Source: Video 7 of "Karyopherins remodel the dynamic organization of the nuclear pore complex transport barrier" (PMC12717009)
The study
The authors use high-speed atomic force microscopy (HS-AFM) on nuclear pore complexes (NPCs) isolated from budding yeast, to film the disordered FG domains tethered inside the central channel, in wild-type and mutant pores.

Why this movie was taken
It shows one isolated pore from the Nsp1FGx2 mutant, in which the FG region of the nucleoporin Nsp1 is doubled in length, giving more FG repeats per pore. This pore is classed as "-CP": it has no detectable central plug, the dense body often seen mid-channel. It lies on mica in buffer, unlabelled. Single panel; colour is height, not fluorescence: black/dark blue low (-20 nm), through cyan, green, yellow and red to white (5 nm). Heights are set relative to the average height of the pore scaffold. 150 ms per frame, real-time playback, clock 0.00 to 9.90 s; scale bar 10 nm; cropped, Gaussian-smoothed and enlarged. Each frame is scanned line by line (fast axis horizontal), so different rows are recorded at slightly different times.

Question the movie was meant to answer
How do the contents of the channel look and behave over time in this mutant pore when no plug is present?

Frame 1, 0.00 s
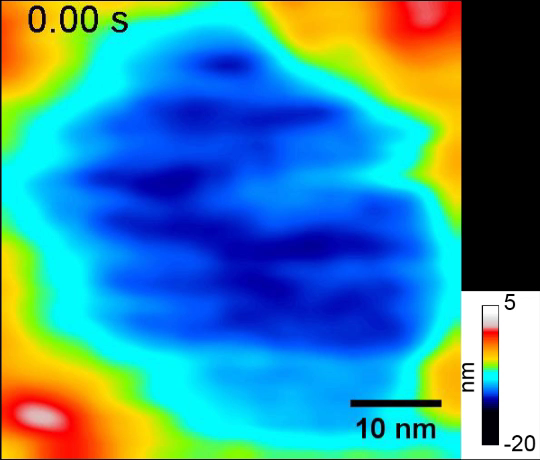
The nuclear pore complex is the gateway between nucleus and cytoplasm: an eightfold scaffold surrounds a central channel into which FG nucleoporins, including Nsp1, send tethered, disordered chains. From other work, these chains hinder large inert molecules, while transport receptors cross by binding the FG repeats briefly. In this mutant the FG region of Nsp1 is doubled, so the experiment asks whether more FG material, without a central plug, fills the channel, condenses or keeps moving. The pore is isolated, with no energy supply, so motion here should be thermal.

At the start, the channel is plug-free but not featureless. The scaffold rim, tallest at a few uneven knobs, encloses an opening about 40 nm across, with contents roughly 8–13 nm below the scaffold reference. Instead of one central mass, low, diffuse elevations separate deeper pockets. One ridge reaches inward from the wall, and a shallower shelf lines another part of the rim; both are probably FG chains crowded near their anchors, though single chains cannot be identified. Many features are drawn out along the fast scan axis, as expected if chains move between successive lines, although scanning noise could contribute. Whether they rearrange needs later frames.

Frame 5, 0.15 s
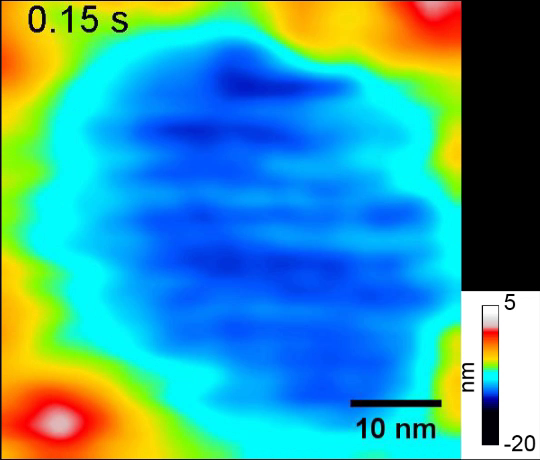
The FG chains probably shift around within one 150 ms frame, while the scaffold holding them largely keeps its shape. The deepest central pockets have become roughly 1–2 nm shallower, and several low bands now cross the interior, two of them joined to the same side wall that carried the earlier ridge. The low shelf along the opposite part of the rim has partly given way to deeper channel, by up to about 1 nm. Because some places rose while others fell and the scaffold knobs stayed about as tall, a simple height offset does not explain the change, though a small drift of the pore and imperfect tip tracking may contribute.

From other work, the backbone of unfolded FG chains moves on picosecond to nanosecond scales (PMC4622936), far faster than this frame rate, so each scan line probably catches a different arrangement. The extra FG material has not gathered into a central mass, and one frame pair cannot show whether the overall filling is a trend.

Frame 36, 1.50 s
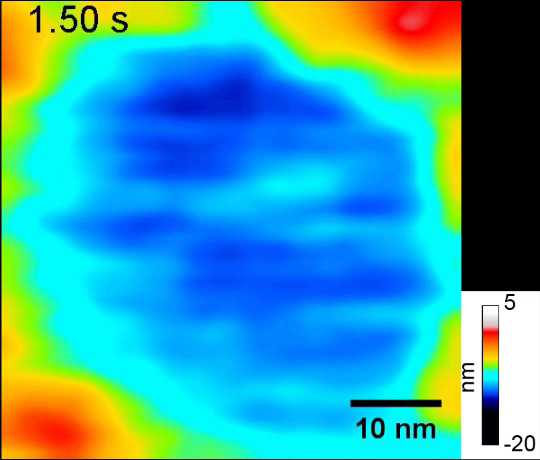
The FG chains keep rearranging, but over about a second they repeatedly stand higher in one off-centre region. A raised patch builds up by about 0.6 s on the side whose wall bore the earlier ridge. It then persists in roughly the same place while changing shape: it merges with the wall near 1.2 s and now stands as a lower island inside the channel, some 2–3 nm above the deepest pockets. Single unfolded chains should relax far faster than this, so the patch probably reflects several chains. They may keep meeting and sticking through weak FG–FG contacts, but a site where anchored chains are simply denser would also read high in every scan without any sticking. A trapped transport receptor or cargo could look similar.

The channel tends to stay deepest on the two flanks of this patch, although the pockets there deepen, shift and refill from frame to frame; the shallowing at 0.15 s was a fluctuation, not the start of filling. The scaffold largely holds its shape, and the extra FG material has still not condensed into a stable central plug.

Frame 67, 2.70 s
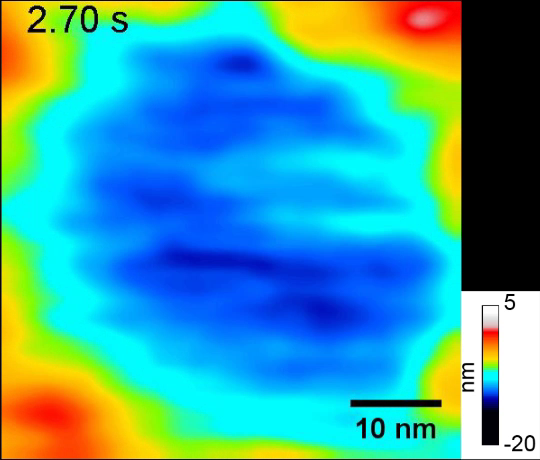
The FG chains keep a preferred crowding site beside the same wall, although its shape never settles. The patch joins the wall at 1.65 s, stands as an island at 1.80 s, reaches in as a finger at 1.95 s, spreads broadly at 2.25 s, flattens, and is now two wall-connected prongs. This repeated attachment favours chains tethered nearby over freely diffusing cargo, whether or not they stick to one another; bound cargo remains possible.

One of the two flanking pockets deepens further from about 1.95 to 2.40 s, when its floor averages 1–1.5 nm below the channel as a whole. By 2.70 s it has largely refilled, after a long hollow opened on the other side of the patch at 2.55 s. Chains in the deep pocket were probably sparse, or mobile enough for the tip to push aside. A simple transfer into the patch is not clear, since the patch flattens while the pocket is still deep. No central plug forms.

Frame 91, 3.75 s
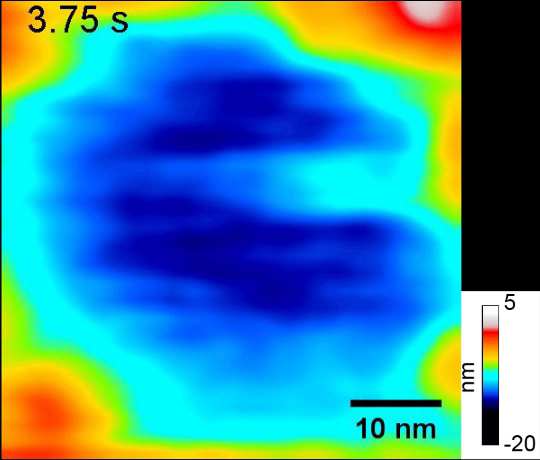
The FG chains go from a loose spread to a tight stub at the same wall site, with the rest of the channel reading deeper. From 2.85 to 3.15 s the two prongs have dissolved into a broad, low patch. At 3.30 s a low ridge spans most of the channel between deeper pockets. By 3.60 s the raised material is concentrated against the wall again, and at 3.75 s it forms a blunt stub reaching roughly 13 nm inward.

Between 3.60 and 3.75 s much of the surrounding channel deepens by about 1 nm, and by more than 2 nm in places, while the stub stays high, which a uniform height shift cannot fully explain. Chains may have collapsed together through FG–FG contacts, leaving fewer elsewhere. Alternatively, the tip pressed deeper through mobile chains but not the stub. Part of the rim also reads lower, one scaffold knob by about 2 nm, and the whole pore shifts by about 2 nm, so tilt or tracking probably contributes. The repeated return strengthens the case for a tethered cluster, but it remains off-centre and is no plug.

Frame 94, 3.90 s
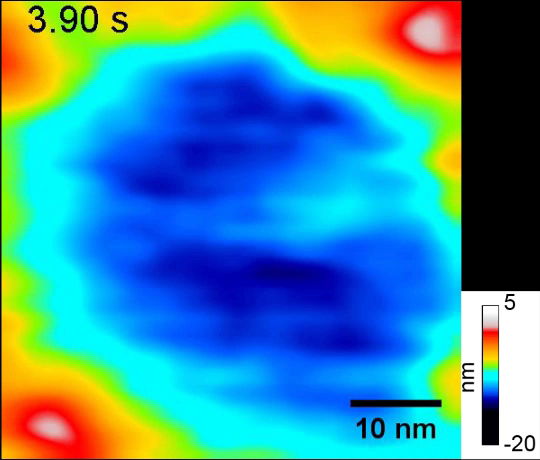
The FG cluster loosens within a single frame without leaving its wall site. The blunt stub drops by perhaps 1 nm and loses its sharp outline, grading into a low band that reaches most of the way across the channel. Chains there are probably exchanging weak FG–FG contacts rather than locking into a solid body.

The channel on one side of the band becomes about 1–2 nm shallower, while a deep pocket remains on the other side and new depth opens toward the rim beyond it. Chain density has therefore probably been redistributed, without a net filling or emptying. The scaffold knobs shift together by about 2 nm, and the cluster shifts roughly with them, as expected if it is tethered to the pore; receptor or cargo bound to those chains would move the same way. The knob that read lower at 3.75 s is tall again, so part of the deepening I described then may have been tilt or tracking. There is still no central plug.

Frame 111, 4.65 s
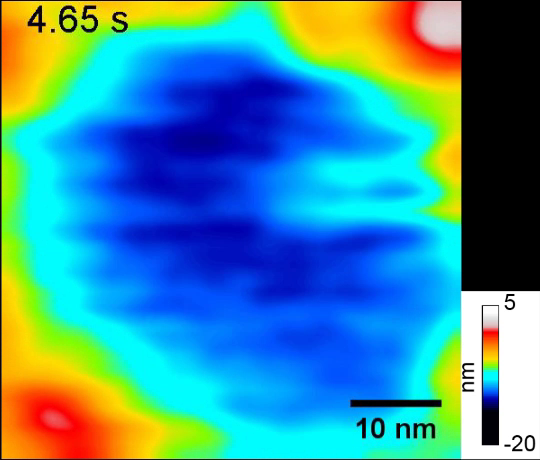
The FG cluster nearly dissolves and then re-forms at the same wall site, suggesting that its position is set by tethering rather than by one lasting aggregate. It bunches into a stub at 4.05 s, and at 4.20 s a band spans the channel, highest on the wall side. The stub shortens at 4.35 s and flattens to a faint rise at 4.50 s. By 4.65 s two joined prongs reach roughly 15 nm inward, some 4–5 nm above the deepest pockets. Nearby anchored chains probably lose and regain FG–FG contacts within a frame or two. Bound cargo is not excluded, but would have to become nearly invisible to the tip at 4.50 s.

The channel opposite the prongs is now deep, while a stretch near another part of the rim has stayed about 1–2 nm shallower since 4.05 s, probably through local chain crowding. Two opposite scaffold knobs change height in opposite directions, so slight tilt may contribute. No central plug forms.

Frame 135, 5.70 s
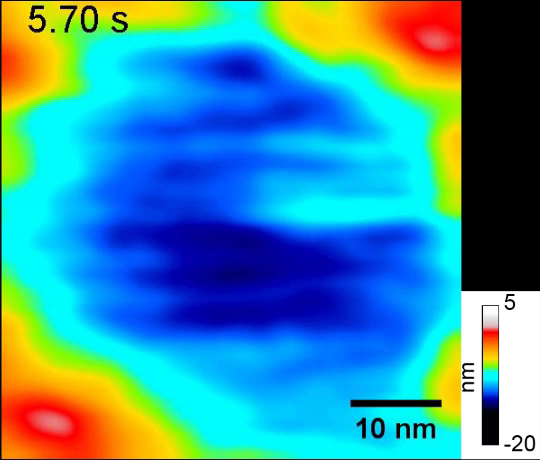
The FG cluster stays at its wall site throughout this interval, though nearly every frame catches it in a different shape. The two prongs fuse into a tapering wedge at 4.80 s, thin to a ridge at 4.95 s and soften by 5.10 s into a low patch set slightly off the wall. A blunt, wall-attached stub is back at 5.25 s, flattens into a broad, low rise at 5.55 s, and stands as two unequal ridges at 5.70 s. Tethered neighbouring chains that rearrange between scans, with or without brief FG–FG contacts, would explain this better than a rigid obstacle would; flexibly bound cargo remains possible.

Depth has also switched sides. The formerly deep channel on one flank of the cluster is shallower, while a pocket nearly 30 nm long opens on the other, some 1–2 nm deeper than at 4.65 s. These opposite changes point to local redistribution, or to changes in how far the tip pushes chains aside, rather than overall emptying. The shallow shelf near the rim, which I described as lasting, fades at 4.80 and 5.25 s and returns in between. No central plug forms.

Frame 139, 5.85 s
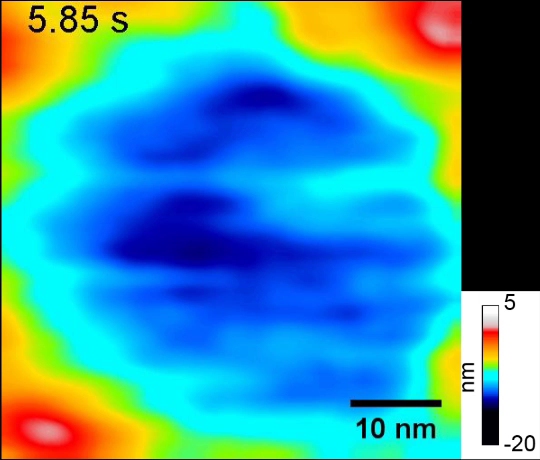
The FG chains redistribute within one 150 ms frame, yet the cluster keeps its hold on the same wall. Its two unequal ridges have merged into one broader, softer mass, highest along one edge. A low band now runs from it across the channel to the opposite rim, between separate deep pockets. Neighbouring chains probably rearranged and spread inward; the band need not be continuous chains bridging the pore.

The long pocket beside the cluster was short-lived. Its half farther from the cluster has become roughly 1 nm shallower, while its deepest part survives as a shorter hollow that now reaches around the cluster's inner end. Chains probably swung back into the refilled part, or resisted the tip more there. Part of the shelf near the rim has deepened at the same time, so this is not a uniform height shift. Two opposite scaffold knobs lie about 2 nm farther apart, so scan distortion may exaggerate small displacements. No central plug forms.

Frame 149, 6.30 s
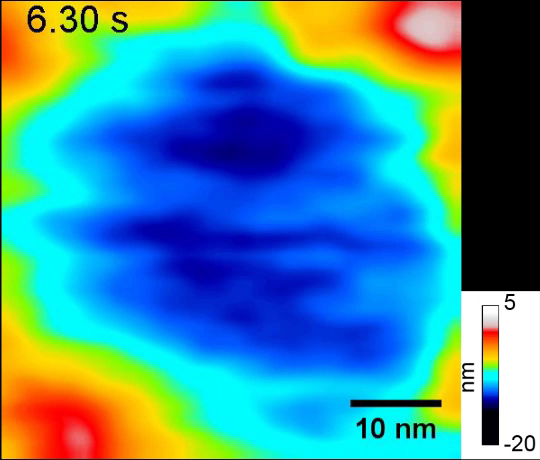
The FG cluster loosens over about half a second, leaving the plug-free channel more open than it was at 5.85 s. Its chains spread into a broad, low patch at 6.00 s, then leave a narrow point beside the wall above a soft low band at 6.15 s. By 6.30 s only a faint rise remains there, much like the near-disappearance at 4.50 s. Nearby chains have probably lost enough FG–FG contacts to become too mobile or too spread out for the tip to register as a mass.

On one flank, a pocket about 15 nm long now sits where chains were higher, roughly 2 nm deeper. The channel on the other flank has also deepened, while the long hollow present at 5.85 s has narrowed. Chains may have retreated toward the walls or below the tip's reach, or yielded more to it, so the deepening need not mean fewer chains. Opposite scaffold knobs appear closer together and change height unequally, so distortion or tilt may contribute.

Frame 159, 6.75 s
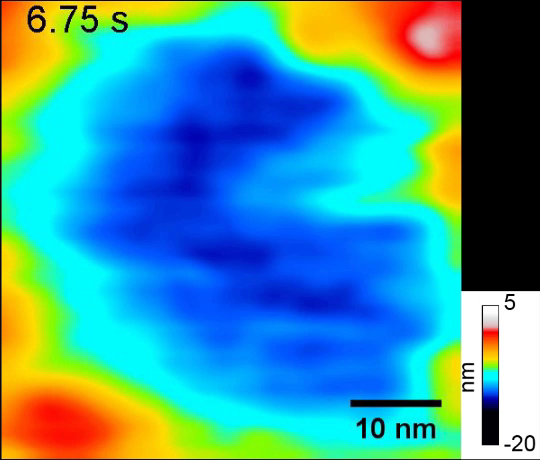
The FG cluster re-forms at its usual wall site within one 150 ms frame and then gains height, so the opening at 6.30 s was brief. A narrow finger projects from the wall at 6.45 s. By 6.60 s it has become a band across the channel, highest on the wall side. At 6.75 s the material forms a broad, tapering stub reaching about 20 nm inward, its highest part again joined to the wall. Neighbouring tethered chains probably met, spread, then bunched, perhaps through renewed FG–FG contacts; chain-bound cargo could follow the same path.

The 15 nm pocket of 6.30 s shifts, shrinks and largely refills, leaving a shallower, narrow hollow around the stub's inner end. The stub now occupies part of that pocket, 1.5–3 nm higher than before. Material along the opposite wall also rises by 1–2 nm, while two patches near the rim become deeper. Some filling probably came from chains spreading back or resisting the tip on both sides of the pore. The whole pore shifts by only about 1.5 nm, too little to account for this, though one knob moves more than its opposite, so distortion may add to it. The cluster remains off-centre, not a plug.

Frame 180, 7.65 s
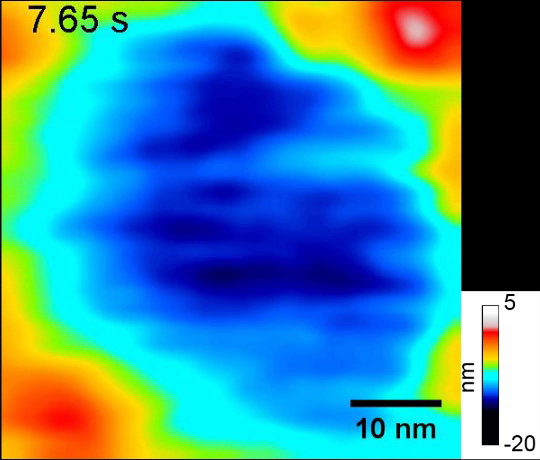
The FG cluster takes a different shape in each frame at its wall site, then slims down as deep channel opens on both flanks. Its stub broadens into a block at 6.90 s and spreads most of the way across the channel at 7.05 s, then loosens into faint bands at 7.20 s. A compact stub returns at 7.35 s and becomes a channel-spanning band at 7.50 s. By 7.65 s it is a narrow finger reaching roughly 16 nm inward. The spreading and tightening follow no regular cycle; neighbouring tethered chains probably rearrange between scans, perhaps trading FG–FG contacts, though chain-bound cargo remains possible.

One flanking pocket, nearly 30 nm long, is now among the deepest seen, 1–2 nm lower than at 7.50 s. Over the same frame, a deep pocket nearer the rim fills by 1–2 nm into a broad shelf, while the scaffold knobs change little. These opposite changes suggest that chains moved locally or yielded differently to the tip, rather than the pore emptying. No central plug forms.

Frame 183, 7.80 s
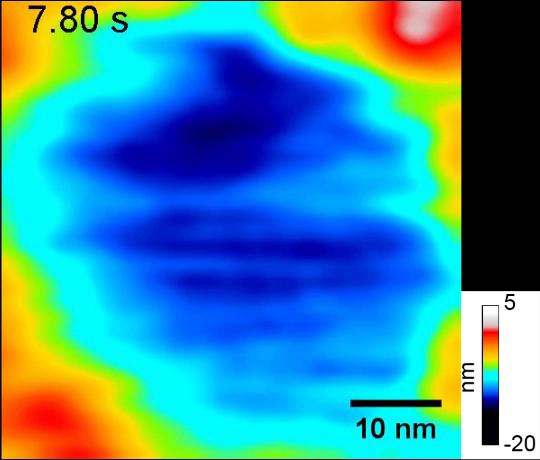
The FG cluster loosens from a narrow finger into a lower, broader band, and its wall attachment appears to slide about 3–4 nm along the rim. The cluster's crest drops by about 1 nm as low material extends to the opposite wall, dividing the channel in two. The neighbouring scaffold knobs move only 1–2 nm, so whole-pore drift does not fully explain the slide. Chains from adjacent anchors may now dominate the cluster, although line-by-line distortion could add to the apparent displacement; chain-bound cargo remains possible.

The two flanks change in opposite directions. The pocket on one side deepens and widens into space the finger has left, while material near the rim beyond it rises. On the other side, the nearly 30 nm pocket becomes about 1–2 nm shallower and breaks into narrow troughs, so its great depth lasted only briefly. Chains probably moved locally or resisted the tip differently, without net emptying. No central plug forms.

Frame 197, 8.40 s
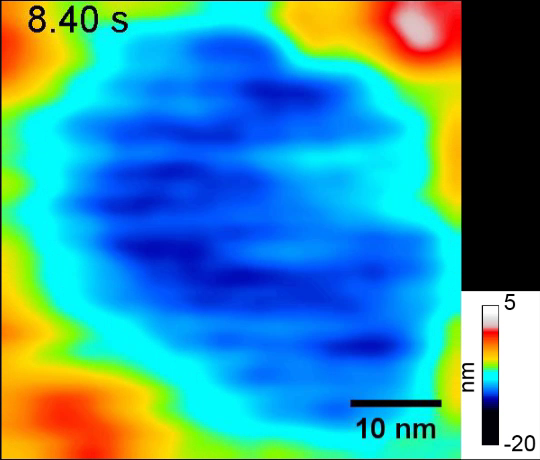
The FG cluster tightens again at its wall site, then relaxes as a deep pocket beside it refills. The cluster spreads into a broad patch at 7.95 s, narrows to a channel-crossing band at 8.10 s and bunches into a blunt stub at 8.25 s. By 8.40 s it is a softer wedge with its crest along one edge. That crest lies about 3 nm back along the rim from the 7.80 s band while the scaffold knobs barely move, so the earlier slide was a reversible fluctuation, not a lasting change of anchor.

The pocket that the finger vacated at 7.80 s stays deep through 8.25 s, changing shape, then much of it rises 1–2 nm within one frame and breaks into low bands. The pocket on the cluster's other flank changes less. A small pocket near the far rim deepens, arguing against a uniform height shift. Chains probably spread out as the stub loosened, or resisted the tip more; chain-bound cargo remains possible. The refilling is diffuse, with no central plug.

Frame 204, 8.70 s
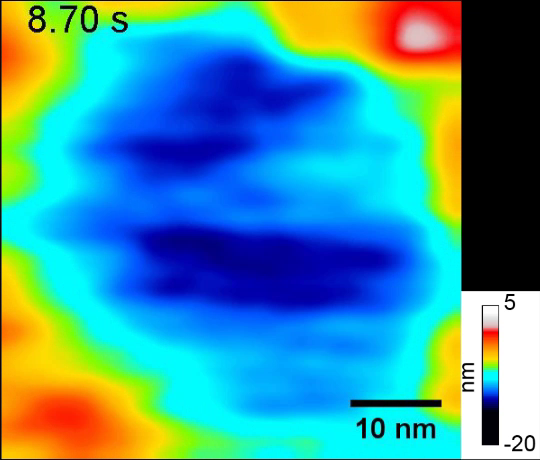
The FG cluster briefly comes apart from its wall and then re-forms there, while the deepest channel changes to the cluster's other flank. By 8.55 s the wall-attached wedge has weakened, and the highest interior material is a low island further into the channel. By 8.70 s the island is no longer distinct and a broad wedge rises from the wall, tailing into a low band across the channel. Chains that had spread inward probably rejoined their neighbours, perhaps through FG–FG contacts, though chain-bound cargo could do the same.

The pocket that now opens is not the one that refilled at 8.40 s but its counterpart on the opposite side of the cluster. It begins to deepen at 8.55 s and by 8.70 s is nearly 30 nm long and 1–2 nm deeper than at 8.40 s. The recently refilled pocket deepens again by only about half a nanometre, in patches, and the small pocket near the far rim fills into a shelf. With the scaffold knobs almost still, this fits local redistribution or uneven yielding to the tip. No central plug forms.

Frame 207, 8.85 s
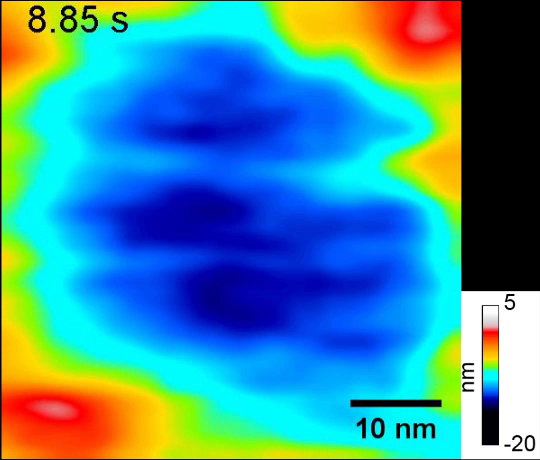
The FG cluster contracts toward its wall within one frame, and its neighbouring chains rearrange rather than leave. The broad wedge narrows to a short stub whose crest lies about 4 nm nearer the rim. A low band still runs from it to the opposite wall, but the far part lies about 4 nm from the earlier tail. The scaffold beside the stub bulges inward by about 2 nm while that far part shifts the other way along the rim, so pore drift alone does not explain the change.

The long pocket splits into two hollows separated by a thin, low band, with a patch on the cluster's wall side rising about 1 nm. One hollow deepens by 1–2 nm into space the old tail occupied; the other extends toward the far rim, where the shelf also gives way, while the opposite flank becomes 1–2 nm shallower. Chains probably spread into part of the pocket as others withdrew, or yielded differently to the tip. Chain-bound cargo remains possible, and no central plug forms.

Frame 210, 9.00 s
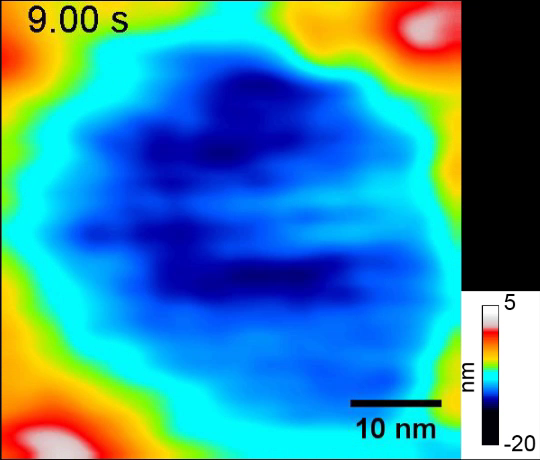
The FG cluster opens from a compact stub into two prongs on the same side of the channel, so its chains have probably traded a close bunch for a looser spread. One prong reaches some 20–25 nm inward and the other about 15 nm, both lower than the stub's crest. The inward bulge of the rim beside the stub has retreated by several nanometres, so what I called scaffold at 8.85 s may have included dense FG chains piled against it.

The low band that ran to the opposite wall is gone, and channel there is now roughly 1–2 nm deeper. The two hollows on the other flank have partly joined as the thin band between them fades, while a shelf near the rim beyond them widens. Chains probably redistributed locally or yielded differently to the tip. The whole pore shifts by about 2 nm, and one scaffold knob moves about 4 nm while its opposite barely moves, so drift and distortion may account for part of the cluster's 3–7 nm shift along the rim. No central plug forms.

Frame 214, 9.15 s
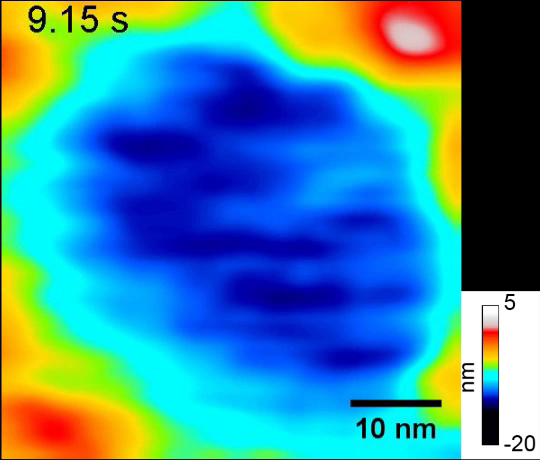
The FG cluster loosens unevenly: one prong softens while the other loses its hold on the wall. The longer prong drops by roughly 1–2 nm into a diffuse patch reaching inward from the usual wall site. Where the shorter prong was rooted there is now a small hollow, 1–2 nm lower, and only low material remains further into the channel. The cluster as a whole is as low as at any time so far, yet still stands about 1 nm above the pockets on its flanks. Neighbouring chains probably became too spread out or mobile to register as a mass, perhaps by losing FG–FG contacts; loosely held cargo remains possible.

A narrow trough opens along the vanished prong's flank, and a low band separates it from what remains of the long pocket. The shelf near the rim beyond that pocket gives way to a new hollow, while material on the opposite side rises by 1–2 nm. The scaffold knobs shift only 1–2 nm, although one reads lower by nearly 2 nm, so tilt may contribute. Depth is therefore probably being redistributed in smaller patches, with no central plug.

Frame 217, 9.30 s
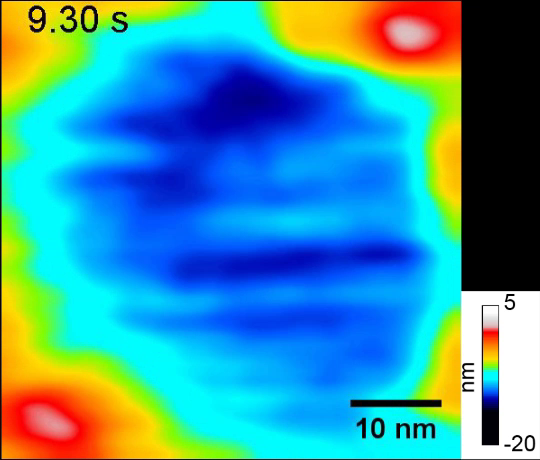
The FG chains spread back through much of the channel within one frame, so the loosening at 9.15 s was not a loss of material from the pore. A band about 24 nm long now reaches inward from the cluster's wall, filling the hollow left by the shorter prong; its crest lies near mid-channel, about 2 nm higher than before. Chains from the cluster probably met again further from their anchors, though chain-bound cargo could do the same.

The remains of the long pocket and the new hollow near the rim beyond it fill by about 1–2 nm, while a narrow trough beside the band extends to the cluster's wall. A thin finger also crosses a former hollow by the opposite wall. One scaffold knob on the shallower side rises by about 1 nm, so tilt may add to the filling, but another pocket stays deep and widens. The mid-channel crest is an elongated, low band in a single frame, not a central plug.

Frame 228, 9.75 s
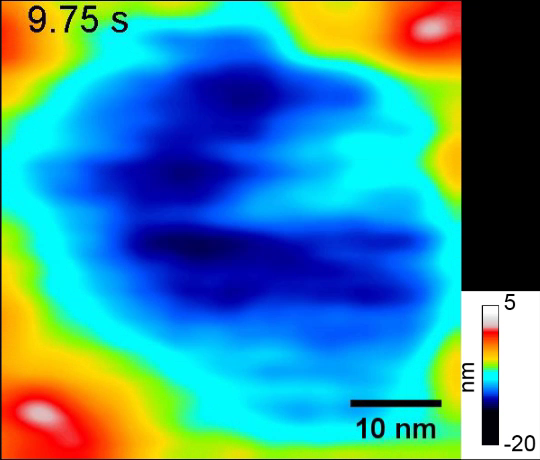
The FG cluster gathers back at its usual wall site over three frames, and the channel around it deepens, so the mid-channel crest of 9.30 s was a passing excursion. At 9.45 s only a narrow finger projects from the wall, with a small raised spot just inward of its tip. By 9.60 s a broader, two-lobed patch has formed there, and by 9.75 s it has become a thick wedge reaching about 20 nm inward, highest where it meets the wall. Neighbouring tethered chains probably regrouped, perhaps through FG–FG contacts, though chain-bound cargo remains possible.

Most of the deepening comes in the last frame. The flanking pocket becomes over 30 nm long and among the deepest seen, roughly 1–2 nm lower where a band crossed it at 9.30 s; the thin finger by the opposite wall is gone. The scaffold knobs stay tall, and the pore moves only 1–2 nm, so a uniform height drop is unlikely. Chains may have been drawn into the wedge or yielded more to the tip, but the wedge was already about as high at 9.45 and 9.60 s, before most of the deepening. No central plug forms.

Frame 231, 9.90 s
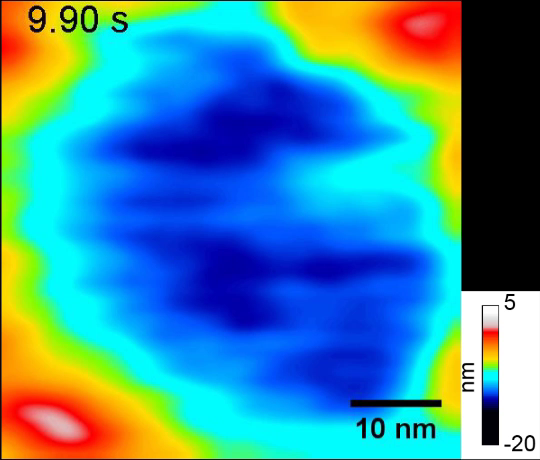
The FG cluster loosens again, keeping its hold on the usual wall site as its outer chains spread into the channel. The thick wedge of 9.75 s shortens to a stub about 15 nm long and loses its edge along one flank, where a trough now cuts to the wall. A low band runs from the stub across the channel, filling a pocket by roughly 1 nm; the deepest part of the long pocket on the other flank also fills by about 1 nm and breaks up. The shelf near the rim beyond it meanwhile gives way to a hollow 1–2 nm deeper, so depth is again redistributed, though yielding to the tip or slight tilt may contribute.

Over 9.9 s, the extra FG material neither condenses into a central plug nor leaves the channel uniformly open. One wall site stands above the pockets on both its flanks in every frame, while the details around this standing pattern are mostly new after 150 ms. The site is therefore probably a place where tethered chains are denser, rearranging faster than the scan; brief FG–FG contacts may help but are not shown. Chain-bound cargo cannot be excluded, nor can one pore show whether the longer Nsp1 causes this.

